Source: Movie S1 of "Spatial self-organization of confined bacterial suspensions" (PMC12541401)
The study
The authors sandwich droplets of swimming Escherichia coli (strain W3110, constitutively expressing green fluorescent protein) between two flat glass plates 130 µm apart, and follow how the cells are distributed over time in droplets of different radius and cell concentration. The plates are oxygen-impermeable, so oxygen enters only from the air-liquid interface at the droplet perimeter. The cells are in a motility buffer without metabolizable nutrients, so they swim but do not proliferate.

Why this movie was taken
It shows a small droplet with a dilute suspension (radius 1.4 mm, initially 5 × 10^9 cells/mL, uniformly dispersed), one of several size and concentration conditions compared. It is a single grey-scale view, described for the matching figure as depth-averaged bright-field, seen through the plates at 30 °C. In bright-field, darker generally means more cells; the fluorescence is not shown. Small water droplets were placed around the sample to keep it humid. Imaging of this kind used a 4× objective at 1 frame per second; playback speed and total duration are not stated, and no clock or scale bar is visible in the first and last frames.

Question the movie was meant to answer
How, if at all, does the distribution of cells in a small, dilute droplet change over time?

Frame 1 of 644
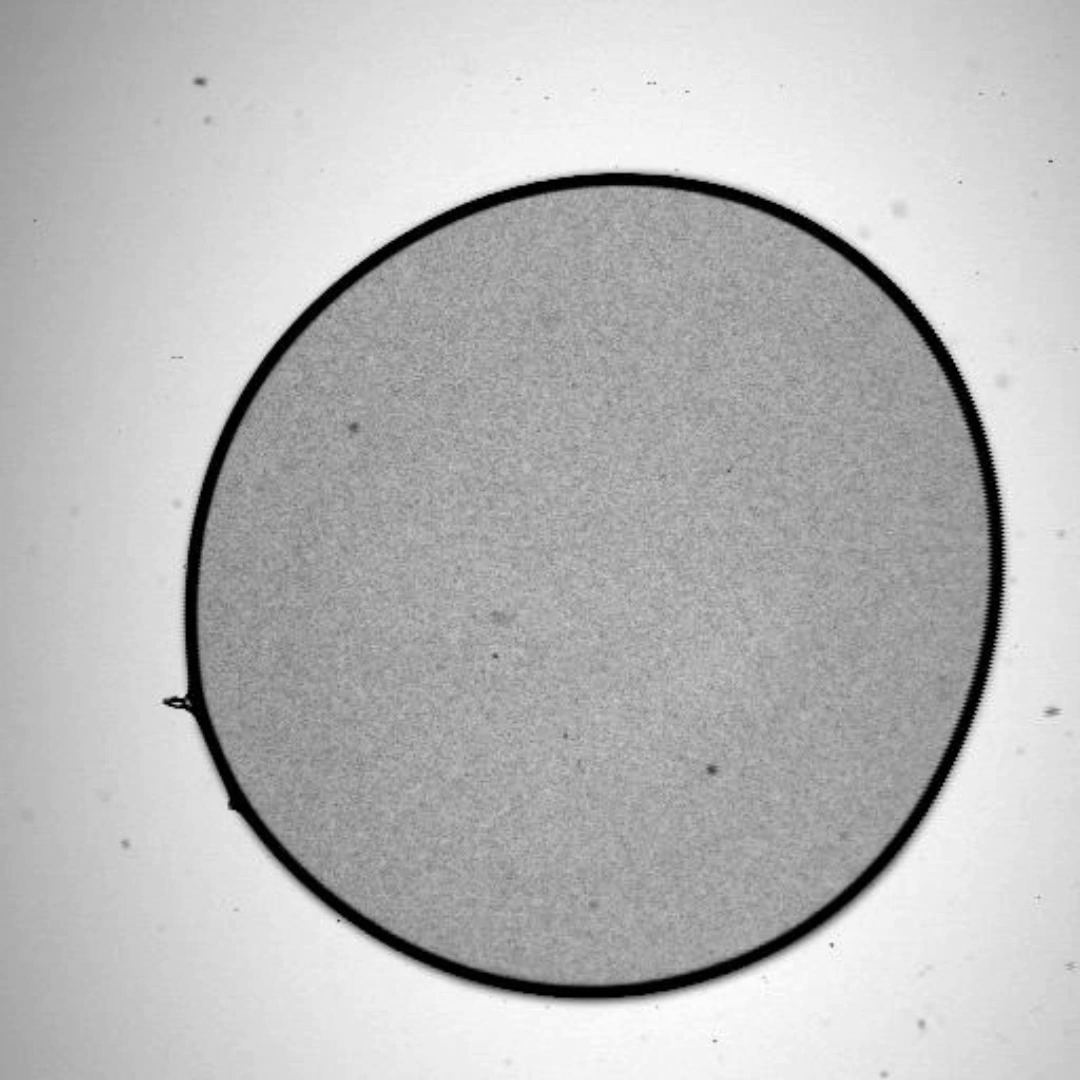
The system is a closed respiratory community: E. coli cells swimming in a thin disc of buffer, drawing on a shared oxygen supply that is renewed only through the air-liquid perimeter. Each cell turns its flagellar motors with the proton motive force. Because the buffer offers nothing to metabolize, that force probably depends on respiring internal reserves with oxygen. From other work, E. coli senses oxygen and its own energy state through Aer and Tsr, which alter tumbling so that runs toward favourable oxygen last longer. Cells without oxygen and fermentable fuel slow down or stop.

The experiment asks whether consumption inside and diffusion from the edge create a gradient strong enough to redistribute the cells. Droplet radius and cell density should set that balance: here the diffusion path is short and total demand relatively low, and since cells do not divide, any local darkening would mean redistribution rather than growth.

At this moment the population is still well mixed. The interior is evenly grey and finely grained, with no dense band, cleared zone or central cluster. The black rim is mostly light refracted by the curved meniscus, so it cannot be read as accumulated cells. Oxygen itself is not visible; it is probably still fairly uniform if mixing was recent.

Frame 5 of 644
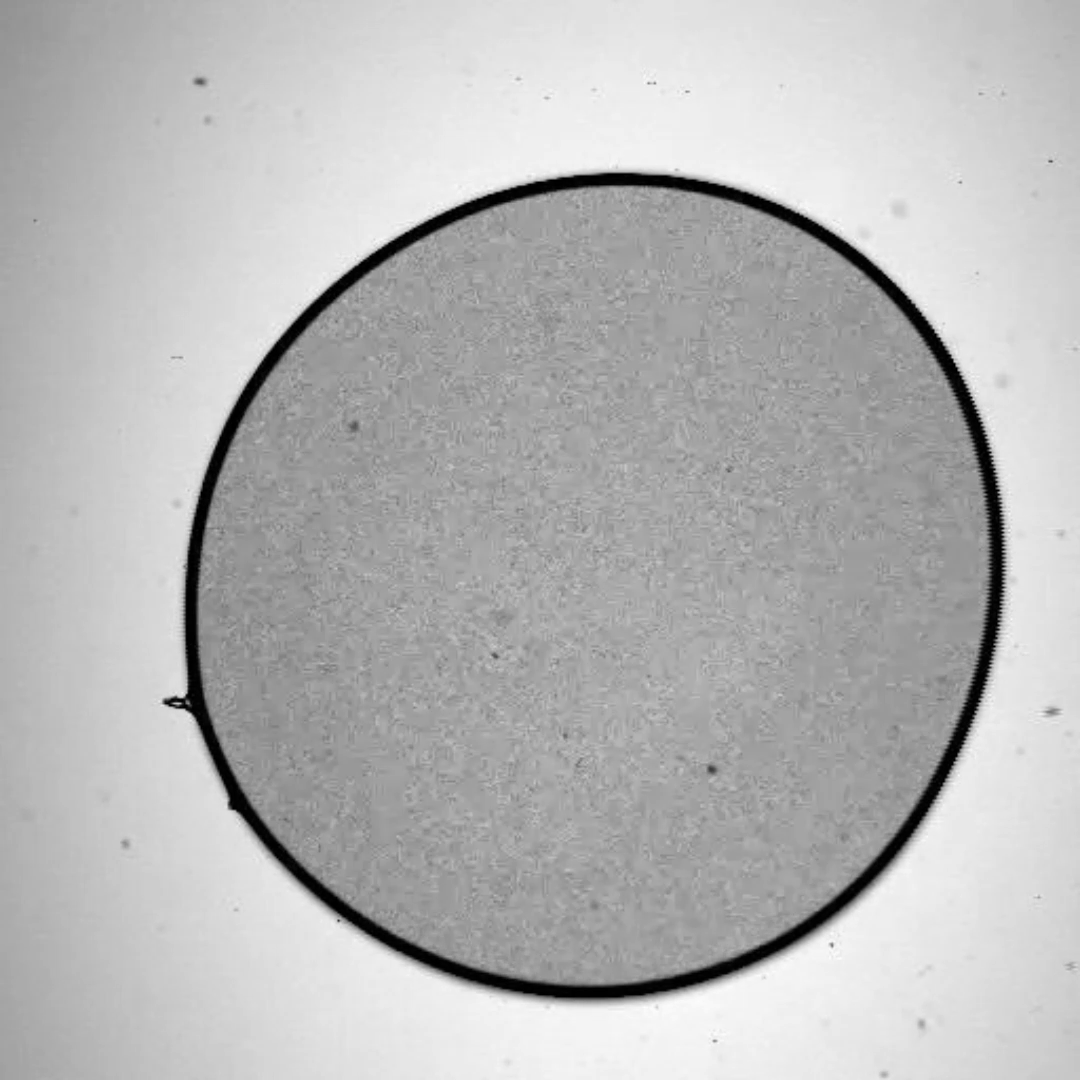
The population remains evenly dispersed: the cells have formed no band beneath the air-liquid edge, no cleared zone and no central cluster, and the interior keeps the same average grey. The brief loss of fine grain comes from video compression, so it does not show cells stopping or dispersing.

An even distribution does not mean oxygen is still uniform. At typical respiration rates from other work, 5 × 10^9 cells/mL could use up the dissolved oxygen within roughly tens of seconds, while oxygen diffusing in from the perimeter of a disc this size needs two to three minutes to settle into a steady profile. So a gradient may be forming, or may already exist, before the cells' arrangement reveals it, and the centre could run short even at this modest density. Cells swim at roughly 20 µm/s and tumble often, so even a biased random walk probably needs minutes to shift many of them over hundreds of micrometres.

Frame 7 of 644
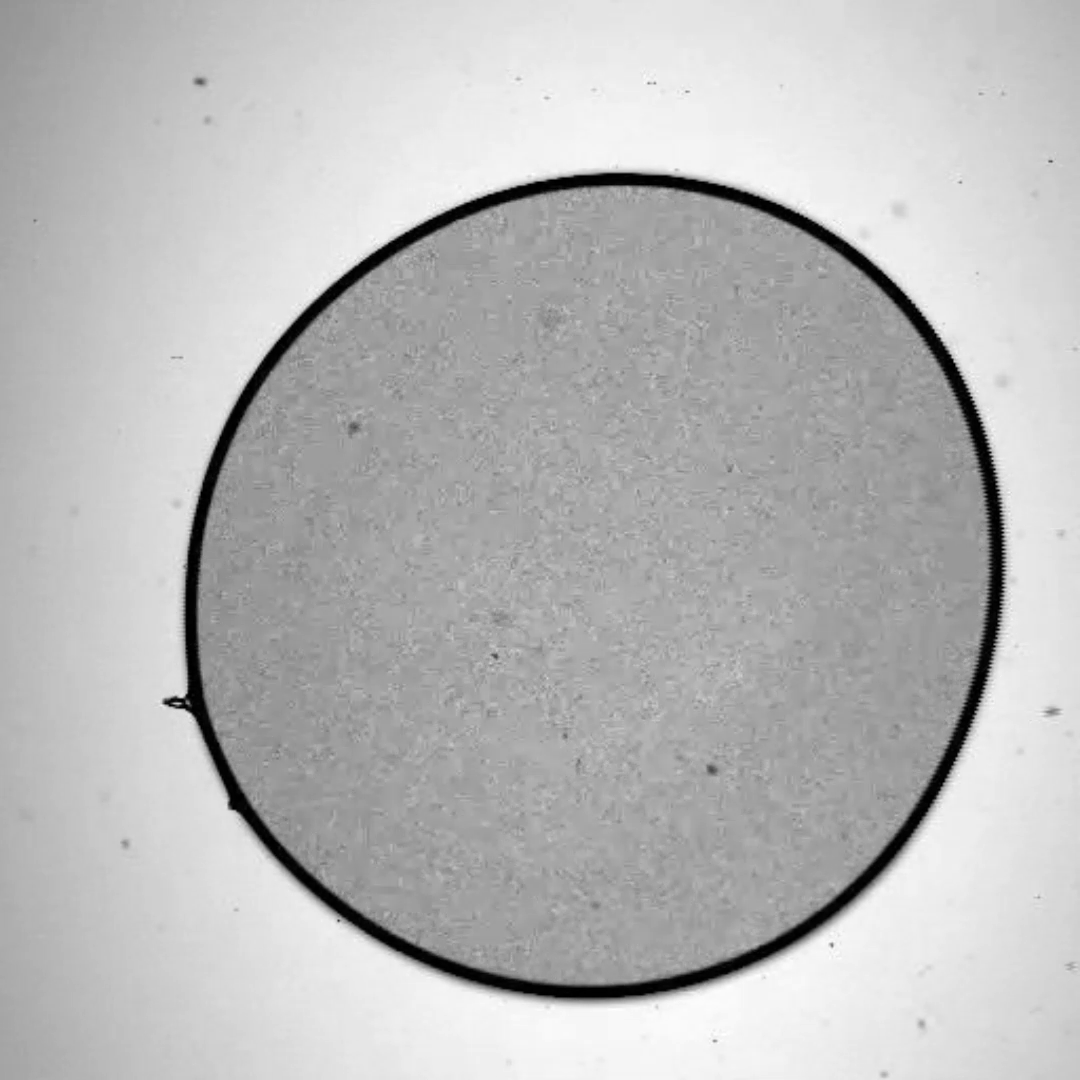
The cells have not visibly redistributed: the suspension keeps the same even grey from beneath the meniscus to the centre, and the patchy changes in fine grain are no larger than the compression flicker. If each movie frame is one recorded second, a cell swimming straight would cover only about 40 µm over this interval, a few percent of the radius, so even a strong bias toward oxygen could hardly show yet.

The air-liquid edge has also stayed in place, so evaporation is not measurably shrinking the droplet or concentrating the cells. The dark specks in the interior hold their positions, but they may be stuck to the glass and so cannot rule out slow flow.

One refinement to the earlier oxygen estimate: cells living on internal reserves probably respire more slowly than fed cells, so depletion could take minutes rather than tens of seconds.

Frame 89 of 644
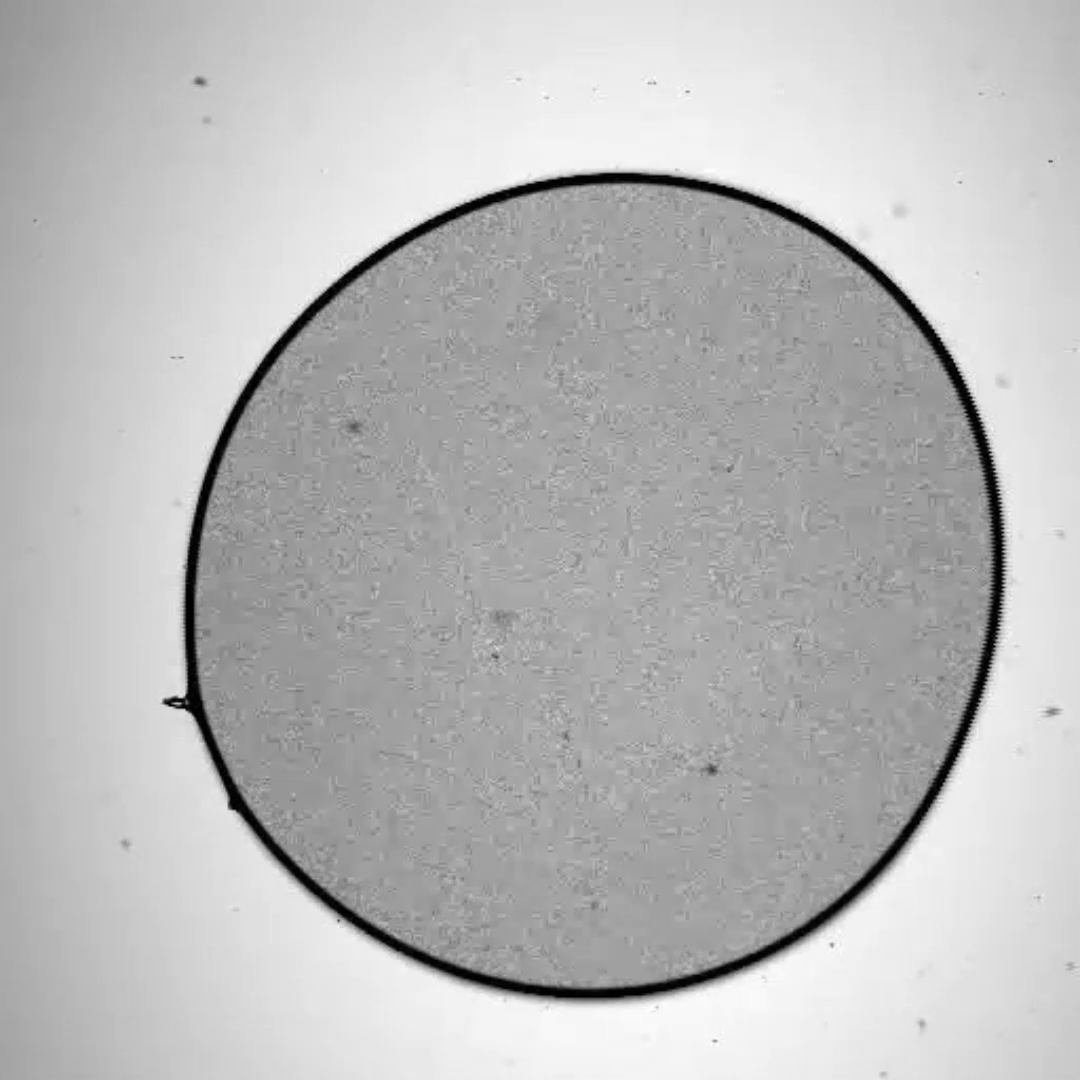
The bacteria still fill the droplet evenly. The interior grey shows no dense band, cleared zone or central cluster, and if anything the faint lighter patch off-centre has softened, a change too weak to count as cell movement. If images were taken once a second, about 80 seconds have passed, or more if the movie skips images. From other work, swimming cells spread by random runs and tumbles over roughly 200 µm in that time, and a strong chemotactic drift could carry them about as far. A strong response to oxygen might therefore begin to show by now, and its absence suggests that the gradient, the cells' bias, or both are still weak.

The meniscus is changing, however: its dark rim narrows by about a fifth while the outer edge stays in place and the droplet's area is constant. The liquid surface is probably adjusting its curvature, through wetting of the glass. This narrowing is not evidence of cells leaving the edge.

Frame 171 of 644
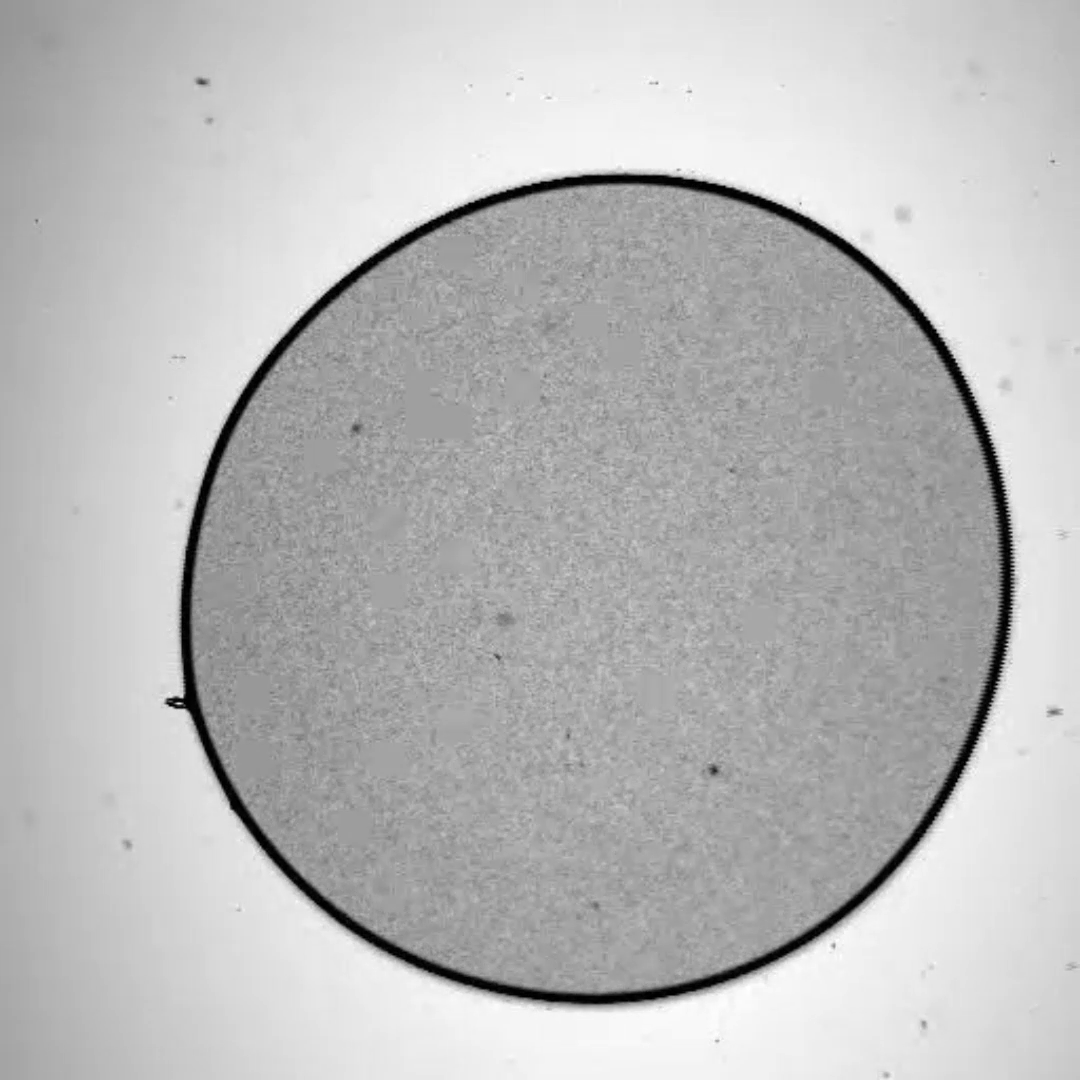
The bacteria remain evenly mixed while the droplet around them swells slightly. The interior keeps its grey from edge to centre, and the marginally lighter middle was already there and probably reflects uneven lighting. If each movie frame is at least one second, nearly three minutes or more have passed, long enough for a sustained bias toward oxygen to begin thickening the margin.

Two explanations remain. By a rough diffusion estimate, oxygen from the perimeter could sustain even the centre if each cell respires less than about 10^5 molecules per second. The margin is narrow: in other work, E. coli at roughly a fifth of this density, in motility buffer with lactate, stopped swimming more than about 2 mm from air (PMC4726332), which implies around twice that rate; cells on internal reserves probably respire less. Alternatively, the centre is already anoxic and its cells have slowed, trapping them in place. Grey level cannot separate these, because it does not show swimming speed.

The perimeter has moved outward by about 1% of the width, mainly on the two sides and one end, adding nearly 2% to the area. The salty buffer may be absorbing water from the humid air, or the liquid is spreading on the glass; either would barely dilute the cells.

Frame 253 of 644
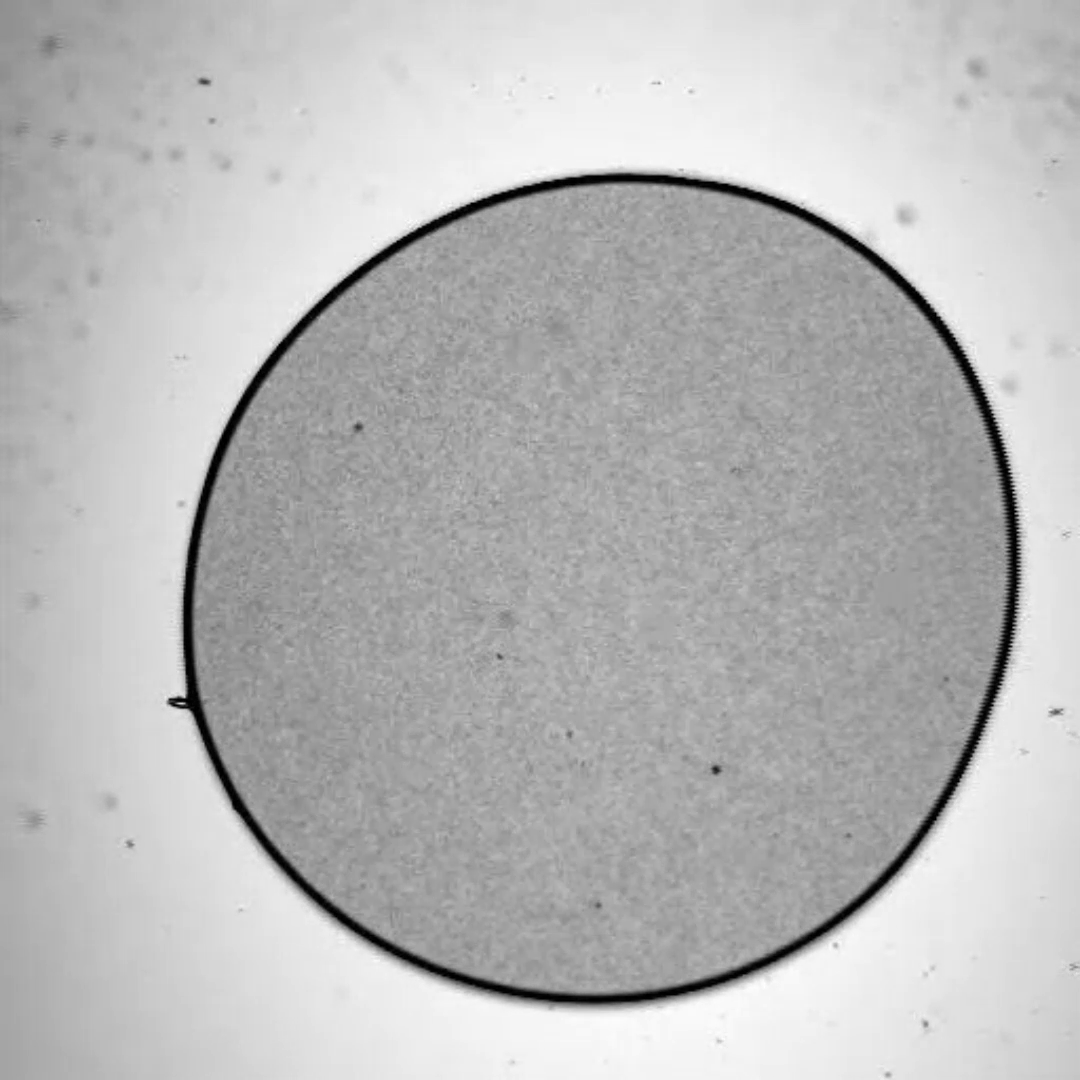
The cells remain evenly spread: no margin thickens, no zone clears and no central cluster forms, and interior grey differs only by flicker. If frames are at least a second apart, the oxygen profile of a disc this size has probably settled, so waiting for oxygen to diffuse no longer explains the uniformity well. This leans toward low respiration on internal reserves, with edge supply reaching the centre and a gradient too shallow to bias runs strongly. A starved core of immobile cells is not excluded, although the cells still swimming around it would then be expected to crowd along the oxygen gradient.

The air-liquid edge reshapes: one shoulder and the side next to it bulge outward by about 1% of the width while a flatter stretch lags between neighbouring bulges, probably as the contact line catches and slips on the glass. No side retreats and the area rises by about another 1%, so the droplet is still gaining ground rather than only changing shape. New blurred spots outside look like condensation, consistent with humid air, so water uptake remains plausible and drying is unlikely to be concentrating the cells.

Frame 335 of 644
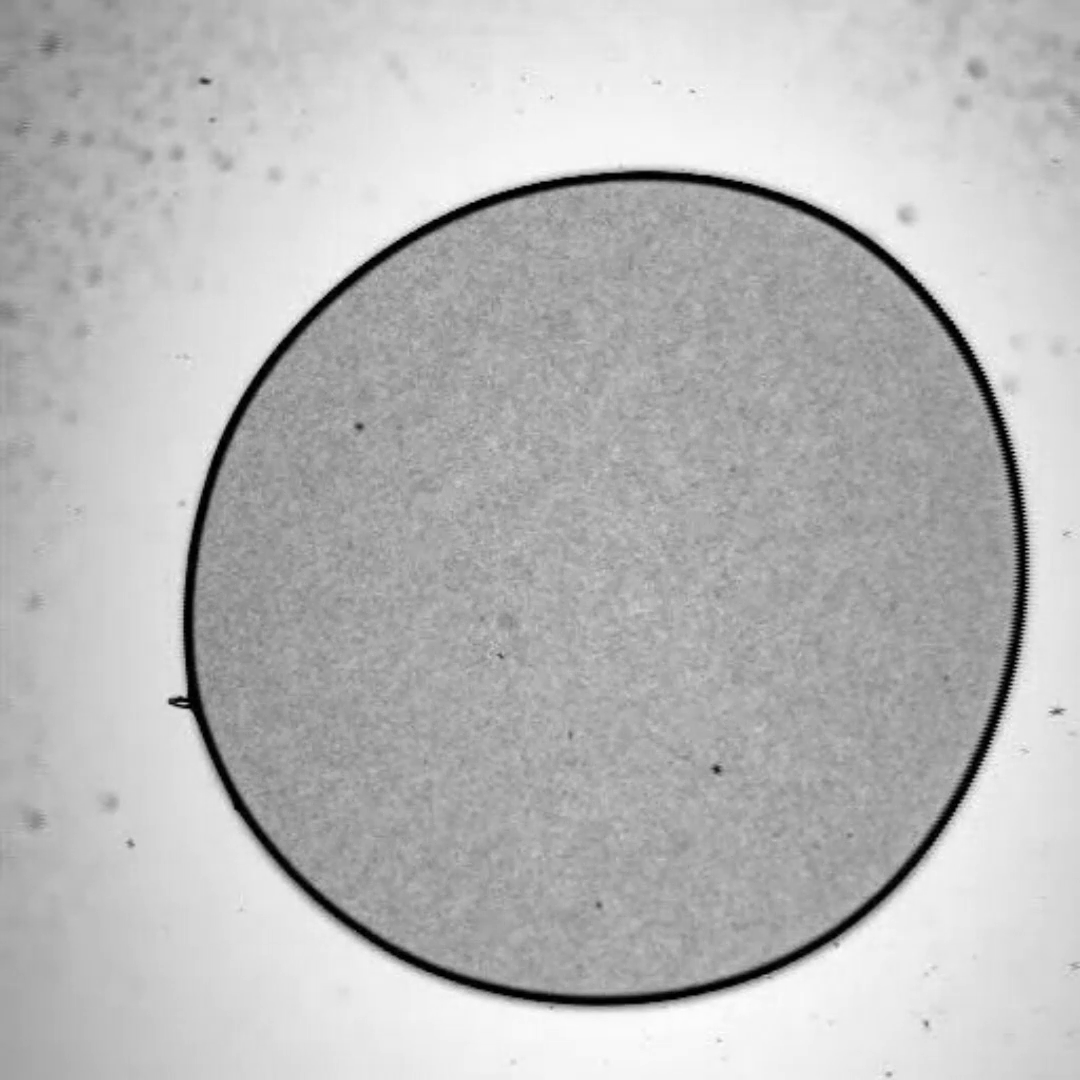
The bacteria remain evenly dispersed, with no thickened margin, cleared zone or dense core. At one second per movie frame, more than five minutes have passed, and random runs and tumbles alone would carry swimming cells several hundred micrometres. This adds a constraint beyond aerotaxis: from theory and other work, swimmers accumulate wherever they slow down. If the centre were much shorter of oxygen than the edge, cells wandering in should slow or stop there and gradually thicken the core or its border. The even grey therefore argues against strong regional differences in speed, and further favours edge supply keeping pace with modest respiration. A uniformly slowed population would look the same, and depth-averaging would hide settling onto the lower plate.

The air-liquid edge keeps creeping outward on one side, by only about 1% of the droplet's width, while the opposite side, beside the attached particle, stays pinned. This probably reflects contact-line slip, perhaps with slight water uptake, and is too slow to rearrange the cells appreciably.

